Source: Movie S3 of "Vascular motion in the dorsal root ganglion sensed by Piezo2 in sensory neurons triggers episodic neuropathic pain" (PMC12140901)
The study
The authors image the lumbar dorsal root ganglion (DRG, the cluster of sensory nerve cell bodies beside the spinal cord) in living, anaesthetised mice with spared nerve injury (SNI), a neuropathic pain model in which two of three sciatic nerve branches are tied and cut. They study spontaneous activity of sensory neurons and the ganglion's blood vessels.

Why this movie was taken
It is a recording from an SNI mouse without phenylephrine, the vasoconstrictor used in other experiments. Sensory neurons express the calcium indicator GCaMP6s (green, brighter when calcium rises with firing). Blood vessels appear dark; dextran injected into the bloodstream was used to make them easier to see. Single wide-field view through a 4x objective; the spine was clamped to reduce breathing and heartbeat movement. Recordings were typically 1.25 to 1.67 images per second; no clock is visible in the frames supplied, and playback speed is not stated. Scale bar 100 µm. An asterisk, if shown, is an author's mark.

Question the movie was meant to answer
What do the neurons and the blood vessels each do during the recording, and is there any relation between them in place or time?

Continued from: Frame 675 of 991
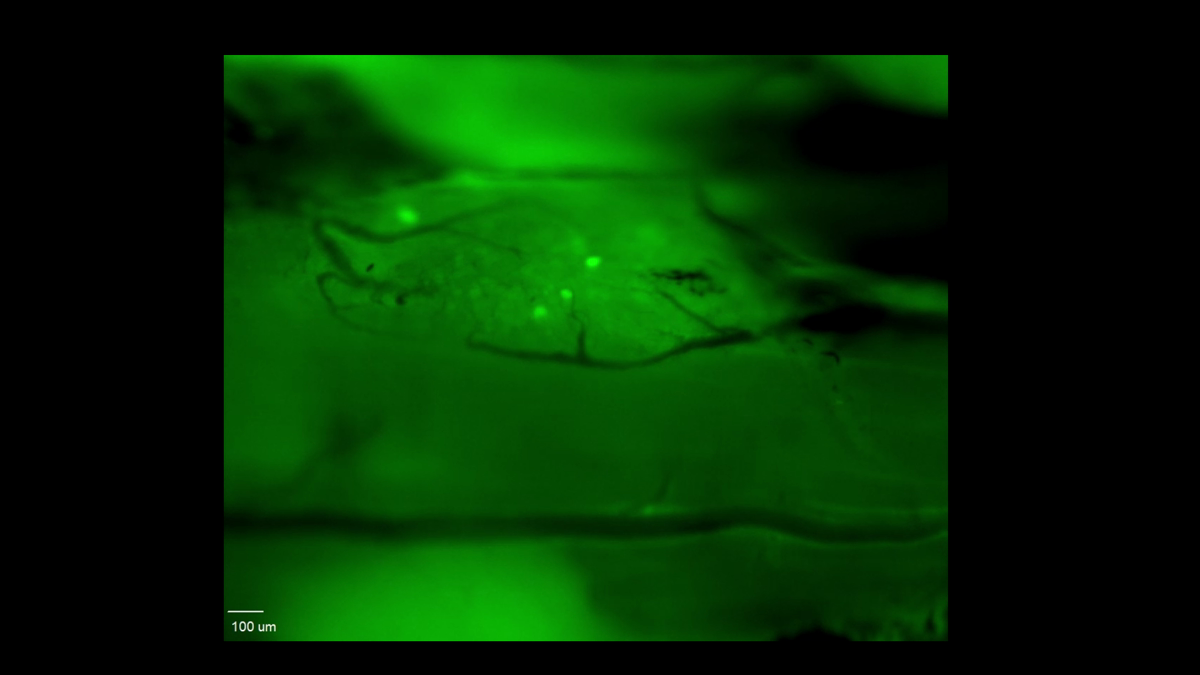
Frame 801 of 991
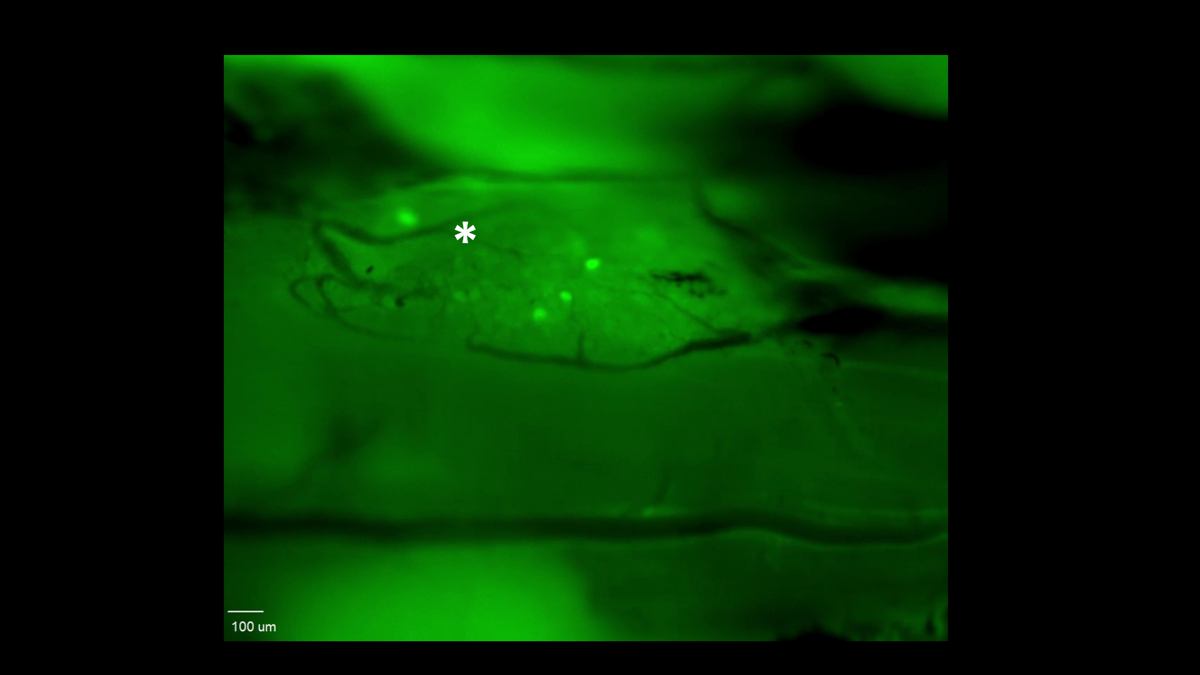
The ganglion moves abruptly just as a second group of neurons begins to stir. Between frames 779 and 783 it shifts by about 2.5 µm, reaching roughly 5 µm by 801. From about frame 795 two small cells in the vessel-rich half brighten, beneath the authors' new asterisk. At the usual recording rates they follow the jump by about 2 to 5 seconds, an order that fits mechanical stimulation but does not prove it: a similar shift around frame 521 brought no cluster. A nearby small soma had already flared alone near frame 725, so excitability there was rising or fluctuating beforehand. The four steady somata hold.

Blood has also been redistributing. The dark column clears from the border vessel after about frame 700 and its side branch is back to its usual contrast by then. From about 730 the converging branch progressively pales, losing more than half its contrast, while the outer loop at the vessel-rich end, invisible since about 590, refills by 759 to 801. Opposite changes at the two ends could be altered routing of blood; they began before the jump, so it did not cause them, although it may exaggerate them.

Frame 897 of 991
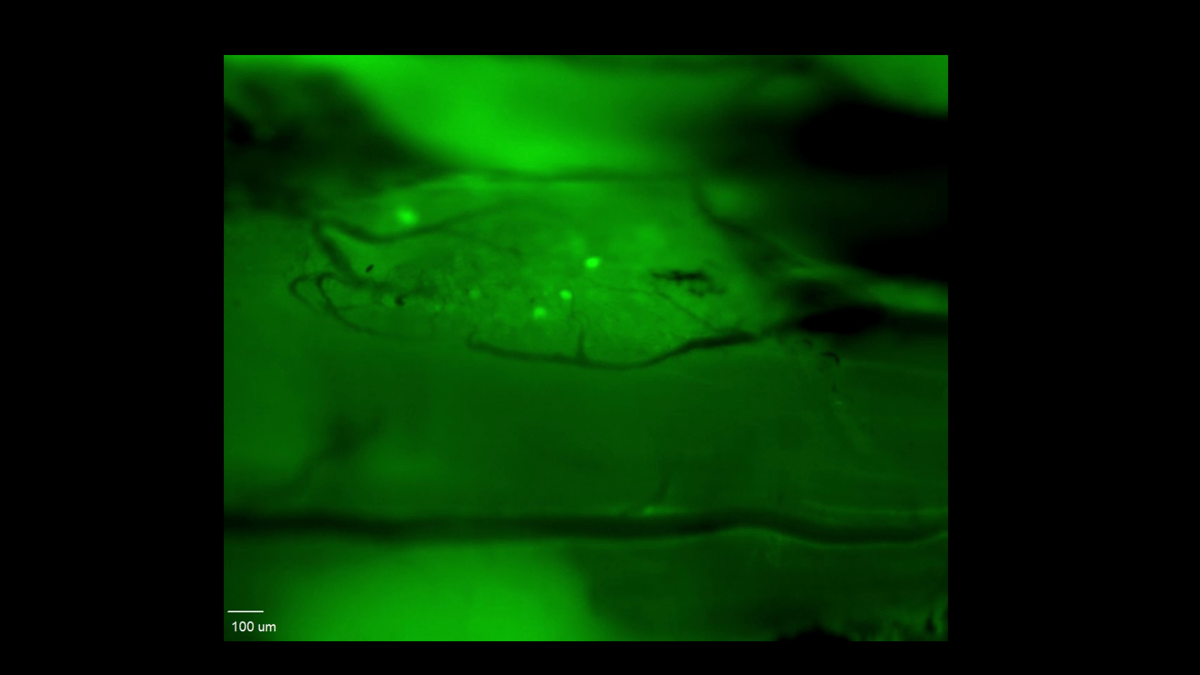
A second cluster of neurons in the vessel-rich half now fires and subsides, beneath the asterisk and next to the tangle of small vessels. One small cell rises by about frame 803 and others follow between 821 and 845, so that about eight small somata are lit by 833 to 849. Recruitment extends toward the vessels and toward the central ganglion over roughly 8 to 11 seconds, far too slowly for axonal conduction. Each cell then fades on its own schedule: the first is half recovered by 833, when others are peaking, and one or two remain faintly bright. This staggered spread fits local coupling or a diffusing signal, though a shared stimulus with differing thresholds could also produce it. Some of these small cells may be nociceptors.

The ganglion holds its displaced position during most of the burst. The thicker vessels nearest the cluster keep their contrast, while the outer loop, several hundred micrometres away, stays filled. At the ganglion's other end the converging branch becomes almost invisible near 849 and then partly refills. Blood routing and firing thus change together, but far apart, so a vascular or mechanical trigger is plausible in order and unproven. The four steady somata do not join.

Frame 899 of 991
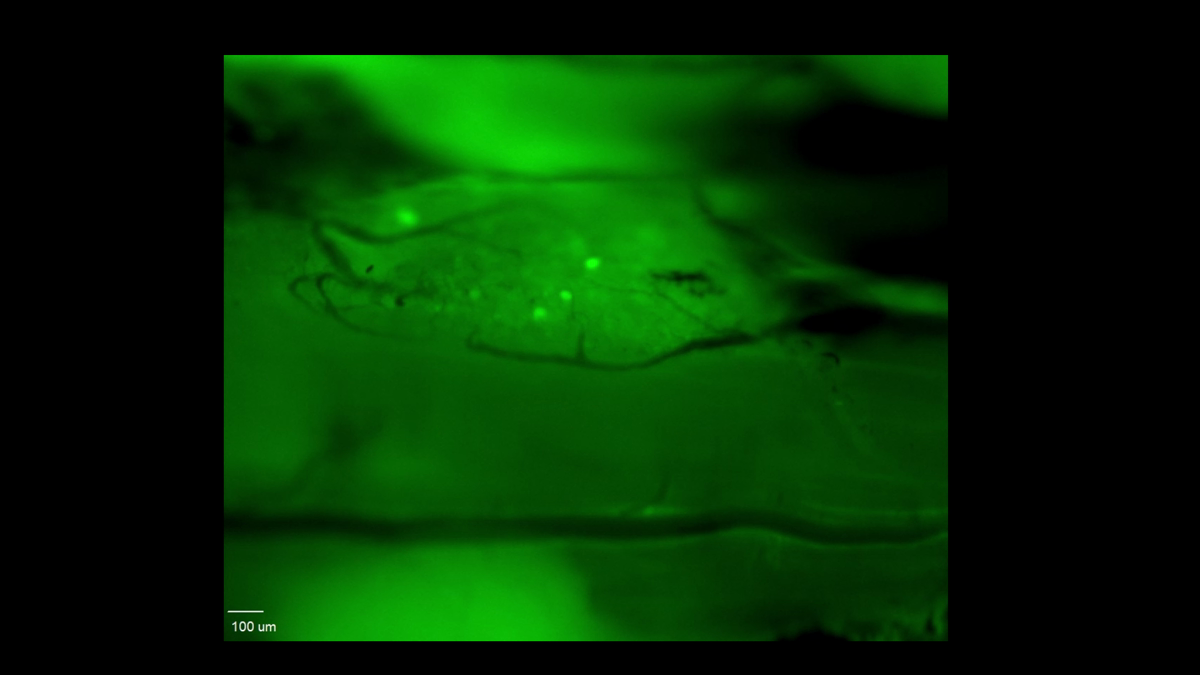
The second cluster stays in the tail of its burst, with no clear change in calcium over these two frames. Because each acquired image is held for about three movie frames, only a single new image separates them, or about 0.6 to 0.8 seconds at the usual recording rates. The small soma nearest the central ganglion remains faintly bright, and the dimmer cells toward the vessel tangle neither flare again nor clearly fade. That is too short for GCaMP6s to distinguish a cell that is still firing from one that has just stopped.

The ganglion itself shifts by about 2 µm between the two images, which accounts for the slight softening of detail. Both fine loops remain filled, and the border vessel, its side branch and the spinal vein keep their calibre, so the movement does not come with an evident change in vessel tone. The four steady somata also hold, and this interval adds no evidence for or against a vascular trigger.

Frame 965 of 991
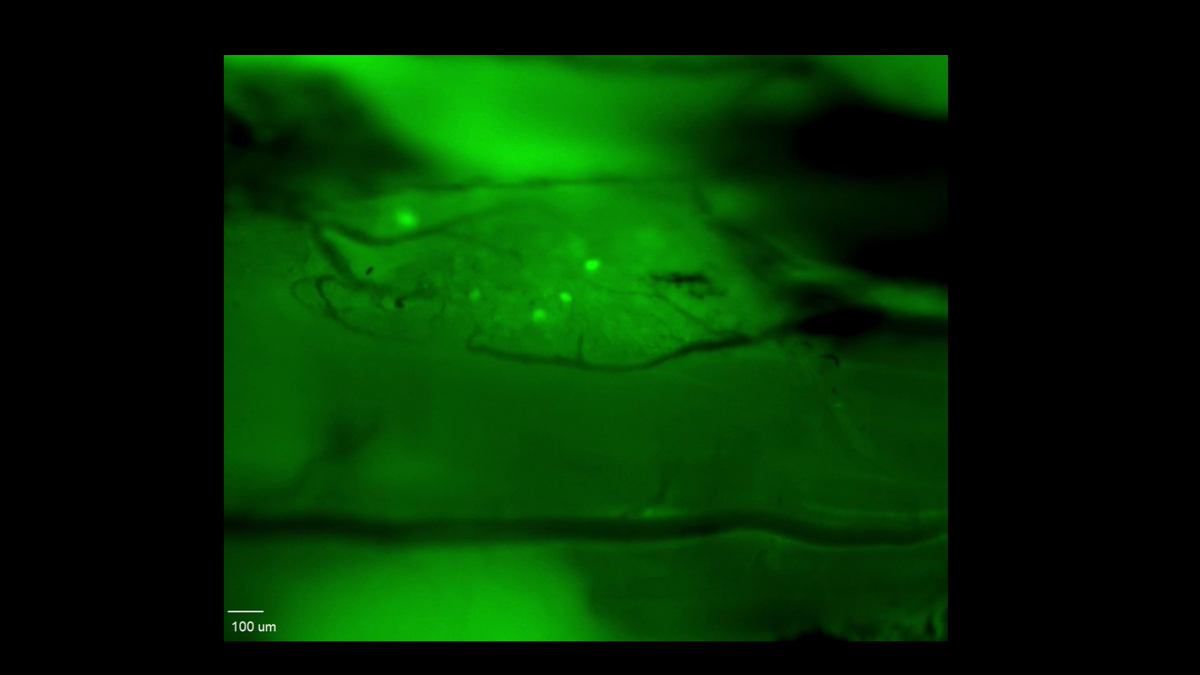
The second cluster has almost fallen silent, but one member fires again. The faint cells nearest the vessel tangle sink into the background by the end, whereas the small soma toward the central ganglion brightens anew from about frame 909, peaks near 917 to 921 and then settles to a lower, still raised level. With each image held for three movie frames, the interval lasts about 13 to 18 seconds. A second rise means this soma is not simply clearing calcium slowly; it probably keeps firing, with a fresh burst. Because this cell has also flared alone, it may be intrinsically more excitable than its neighbours. Local drive may therefore start a cluster while each neuron's own excitability sets how long it lasts.

A faint darker column of blood passes along the border vessel around frames 917 to 935, starting near the wedge and moving toward the vessel-rich end, but it reaches that end only after the soma has peaked, so it did not cause the flare. The ganglion jerks by about 3 µm near 963, and the side branch and outer loop pale around then, so focus may explain much of that change. The four steady somata hold.

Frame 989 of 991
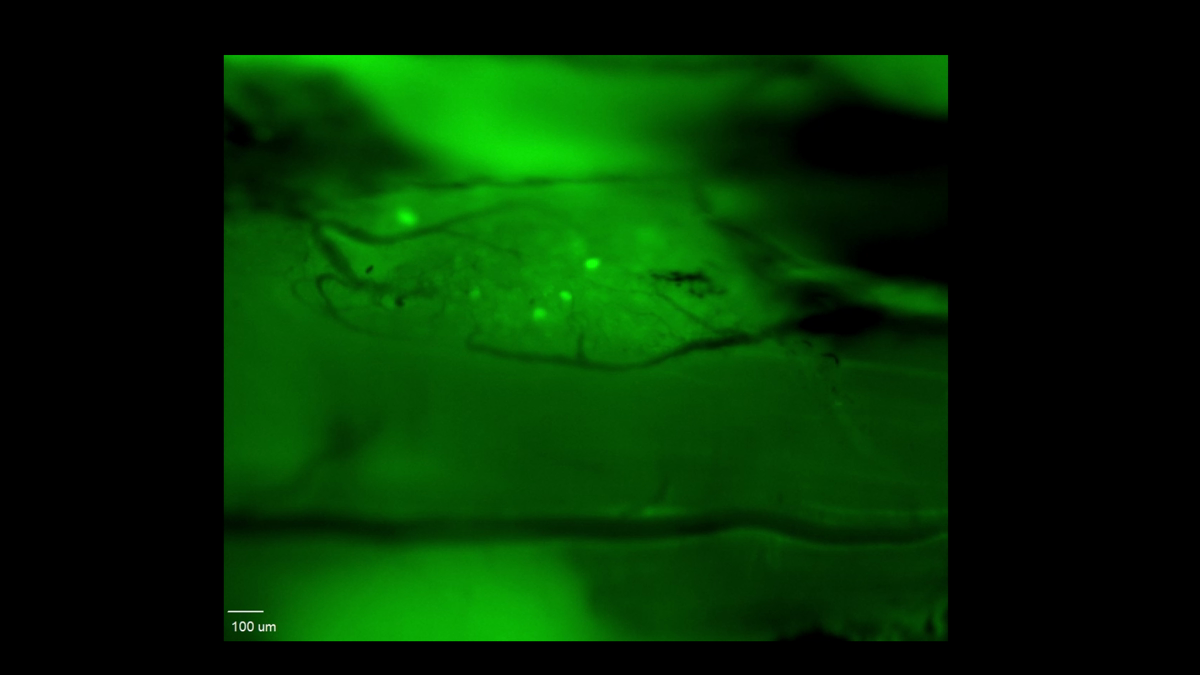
The second cluster is coming close to rest: its last lit soma, toward the central ganglion, dims slightly but still stands above its level before the burst. Its firing may be slowing, or it may be clearing calcium at last, though a slight focus change could account for some of the loss. No neighbour flares again, and the four steady somata hold.

The border vessel's side branch looks thicker and darker again from about frame 977, and its fine extension toward the central somata reappears. Unlike the earlier darkening around frames 655 to 661, this one comes as the ganglion moves back by about 3 µm and other detail sharpens, with no column of blood seen travelling to it. Tissue returning to focus therefore explains it best. The fine loops stay pale, so the outer one may hold less blood.

Over the recording, two neuron clusters fired near vessels, one after a pulse of darker blood passed and one just after the ganglion jerked. Similar blood movements and shifts also passed without firing, so they may favour a cluster but are not sufficient.

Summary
In a healthy DRG, sensory somata rarely fire on their own. After nerve injury, some become hyperexcitable, and GCaMP6s reports their bursts as calcium rises. Each acquired image is held for about three movie frames, so at the usual rates this recording lasts only about 3.3 to 4.4 minutes. Four somata hold high calcium throughout, and most others stay at rest.

Two local clusters fire. The first, in the wedge between two converging vessels, begins at about frame 105, peaks at 123 to 137, declines smoothly and is gone by about 221. After roughly 2 to 2.5 minutes without a cluster, about eight small somata near the vessel tangle become active from about 795, spread until 845 and mostly fade by 965. One of them also flares alone beforehand (485, 725) and again near 917.

The spinal vein keeps its calibre, but blood in the small vessels moves unevenly. Dark or pale columns travel along the border vessel away from the wedge (about 75 to 120, 143 to 250, 635 to 705), the converging branch empties and refills, and a fine outer loop fills, disappears and returns.

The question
The movie answers this partly. It clearly shows spontaneous, spatially clustered firing, both times beside vessels. Vessels are widespread, however, so closeness may be chance.

In time, each cluster follows a disturbance. Before the first, a dark column of blood passed beneath the wedge and the converging branch darkened; the larger paling of the border vessel began only after calcium peaked. The second began about 2 to 5 seconds after the whole ganglion jerked at 779 to 783, while the converging branch was emptying and the outer loop refilling. Yet a larger dark column at 635 to 705, a strong filling of the branch at 551 to 609, and a similar ganglion shift near 521 brought no cluster. Such events are therefore not sufficient, and with two clusters causation is not shown. Focus limits the fixed vessel changes, but not the travelling columns.

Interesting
First, one soma of the second cluster fires alone before it, joins it, then flares again while its neighbours recover. I am confident of these flares, but not why it is so excitable; simultaneous voltage imaging, or a local sodium-channel blocker, could show whether it has its own pacemaker.

Second, the four bright somata join neither cluster. They may fire continuously, be damaged or express more indicator, and the brightest is at the top of the display range, which would hide flares. In inflamed mice, nerve block with lidocaine revealed the true resting calcium of spontaneously active DRG neurons (PMC11017743); because these cells might fire from the soma, the block should also reach the ganglion. A reference fluorophore and an injury marker such as ATF3 would help.

Third, blood reaches neighbouring small vessels unequally. The outer loop vanishes from about 590 to 720 while the inner loop beside it stays dark, which favours intermittent perfusion over focus without excluding a local tilt. Imaging red-cell flow with pericytes labelled would decide, and moving or constricting one such vessel could test whether displacement or perfusion triggers firing.

